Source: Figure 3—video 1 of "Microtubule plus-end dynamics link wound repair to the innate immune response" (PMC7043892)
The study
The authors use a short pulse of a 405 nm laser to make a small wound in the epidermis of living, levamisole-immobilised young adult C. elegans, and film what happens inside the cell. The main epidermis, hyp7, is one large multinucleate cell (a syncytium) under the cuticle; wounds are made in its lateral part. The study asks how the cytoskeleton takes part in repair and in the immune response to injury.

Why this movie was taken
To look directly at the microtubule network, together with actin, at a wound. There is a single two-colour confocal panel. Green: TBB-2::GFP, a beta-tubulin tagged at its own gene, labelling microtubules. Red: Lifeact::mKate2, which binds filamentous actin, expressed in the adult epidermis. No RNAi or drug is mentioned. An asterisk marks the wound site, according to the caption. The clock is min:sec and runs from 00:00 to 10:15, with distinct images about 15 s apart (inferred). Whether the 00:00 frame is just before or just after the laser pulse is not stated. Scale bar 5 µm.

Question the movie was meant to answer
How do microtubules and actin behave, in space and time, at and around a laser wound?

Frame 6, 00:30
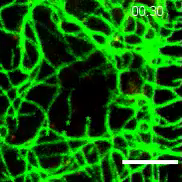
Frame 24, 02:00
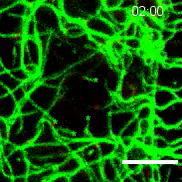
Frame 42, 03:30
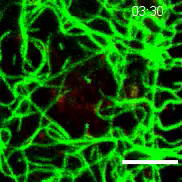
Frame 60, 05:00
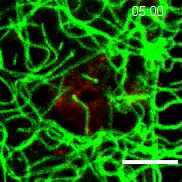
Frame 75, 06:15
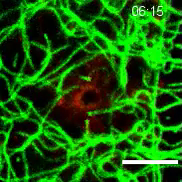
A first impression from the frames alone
One severed microtubule stub keeps the same base for ten minutes and is rescued repeatedly. At 00:30 a stub remains where a bundle stood before the hit. At every sampled time to 10:15 a strand leaves nearly the same point on the marginal bundle, within a few tenths of a micron, while the surrounding mesh is largely replaced. From this base it lengthens (02:15), shortens to about 1 µm (02:45-03:30), crosses the wound (05:15), collapses to about 1.3 µm (06:15) and regrows (07:30). The sheets never clearly show it disappearing, and it always grows into the wound. Earlier notes described single episodes, not the fixed base or the minimum length that seems to survive each collapse. Inference: the stub may hold a stabilised lattice segment, a rescue site or an anchored minus end, so old bundle remnants would decide where microtubules re-enter a wound. Regrowth from a persistent nucleation site, or several microtubules in one bundle of which the shortest survives, would look similar.

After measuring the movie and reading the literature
Cut microtubule stump regrows repeatedly from one place
At the edge of one laser wound in a living worm's skin, a cut microtubule stump was visible in all 40 images taken over ten minutes, held its position for the last eight, and shrank and regrew several times, but why it persisted was not tested.

What cannot be tested comes first. Images are 15 s apart, no bleach mark or minus-end marker exists, and the two other microtubule movies opened do not resolve single stubs. Everything below concerns one stub in one wound.

When the laser hits, the mesh over the wound vanishes and stumps remain along a thick bundle. The stub in question shows signal above its flanks in 40 of 40 post-wound images, while overlap of the general mesh with its first post-wound state falls from 78% to 39%, near chance. From 02:30 its shaft moves over only 0.25 µm. It extends at 02:15, falls to 1.1-1.4 µm by 02:45-03:30, crosses the wound at 05:15, falls to about 1.6 µm at 06:15 and joins the web by 07:30. Stars at the tips are the authors' marks.

Several measurements limit this. In the first two minutes the stub is a splaying pair whose root shifts by about half a micron, so early 'rescue' may be one filament outlasting another. Another free stub on the same margin was lost, a neighbouring strand and a loose fragment persisted almost as well, and 3% of strand pixels in sparse areas are equally persistent. Persistence is therefore unusual but not unique. Proximal and distal brightness, traced in 11 extended images, give ratios from 0.65 to 1.55; a companion filament is neither shown nor excluded.

Does the stub need a special surviving segment? A simple growth-and-shrinkage model without a minimum length rarely matches (at most 1.6%). Adding long pauses changes this: up to 83% of runs then match the short lengths, though only 8% and 2% also make large extensions. A surviving segment is my best reading, at about even odds. Full loss between images is possible at known growth speeds, but matching runs that hit zero were at most 1%.

From about 04:00 Lifeact signal rises on the stub, fluctuating afterwards; none of five windows on other strands shows a comparable excess, and simulated colour blur is too weak. Fig 3C shows the same tint, and the timing fits the paper's actin onset. It follows early survival, so no causal role is shown.

The authors report tips growing and retracting, not a fixed base; figures 2, 3, 8 and supplements looked at do not plot one. Stumps that template regrowth are known in fly oocytes and rescue after laser cutting in vitro. What remains new is one example at a wound in a living epidermis.

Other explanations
(1) Ordinary dynamics with long pauses and chance rescues, no special segment: ~20%. For: up to 83% of no-floor pause runs give the short-length statistics. Against: <=8% and <=2% when the large extensions are required.
(2) Several filaments, the shortest surviving: ~20%. For: two filaments and two tips up to 02:15. For later times the traced proximal/distal green ratio over 11 extended images is mixed: 1.17, 0.85, 1.36, 0.70, 0.95, 0.87, 0.80, 1.09, 1.55, 0.86, 0.65; 4 of 11 above 1, median 0.87. Fixed-column values in a check were mixed too (for example 520/311 and 503/276 against 463/519). No consistent extra polymer at the base, but a companion is not excluded.
(3) Complete loss and renucleation at a fixed site between images: ~10%. For: EB1 growth 0.16 µm/s allows regrowth of 1.2 µm in ~8 s. Against: 40/40 images with strand; <=1% of matching runs hit zero.
(4) A static actin cable, membrane fold or obstacle fixes the position: can coexist with the others; as sole cause within these odds it is folded into (1) and (3). For: Lifeact on the strand from ~04:00. Against: not above other strands by a clear margin earlier.
(5) Drift, repeated frames or stars: excluded for the strand; stars bias lengths.

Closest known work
Nearest opened: PMC4943857 (Nashchekin 2016). Drosophila oocyte Patronin/Shot foci stabilise minus-end stumps that template new growth; Shot binds actin. Same: regrowth from a lasting stump. Differs: no wound, proteins identified there, none here. What is left as new: one example of such behaviour at a laser wound in adult worm epidermis, with Lifeact arriving along it.
PMC7280784 (Aher 2020; opened): in vitro, laser-cut plus ends, 81% shrink to the seed, 19% rescued along the lattice; with CLASP 53% regrow from the cut. Same: regrowth after a cut. Differs: purified system; the passages read do not follow one stub through repeated collapses for minutes.
PMC7043892 (source; opened): same movie, growing and retracting tips; no persistent stub.
PMC5053806 (Chuang 2016; opened in passages): PTRN-1/DAPK-1 in epidermal microtubules and wound repair; no single stubs in passages read.
Abstract only: PMC9018073 and PMC3260198 (localised rescue), PMC10011731 (CLASP2 crosslinks F-actin along microtubules in vitro), PMC4608005 (NOCA-1, PTRN-1, gamma-tubulin epidermal arrays).

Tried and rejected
Base fixed for the whole ten minutes: rejected for the first two. First simulation: no positive control and too strict; replaced by a check. Conclusion from a check that a floor is needed: withdrawn in part after the pause model of a check. 'Proximal and distal equally bright': withdrawn as worded; the traced ratios are mixed. Stub unique in persistence: rejected. Steady continuation straight through the bundle at x=87: not seen at rows 148-156, unresolved by eye in a check. Chroma blur as source of red: simulated, too small. Fig 3 videos 2 and 3: stubs not resolvable. Ten literature searches: no direct match found.

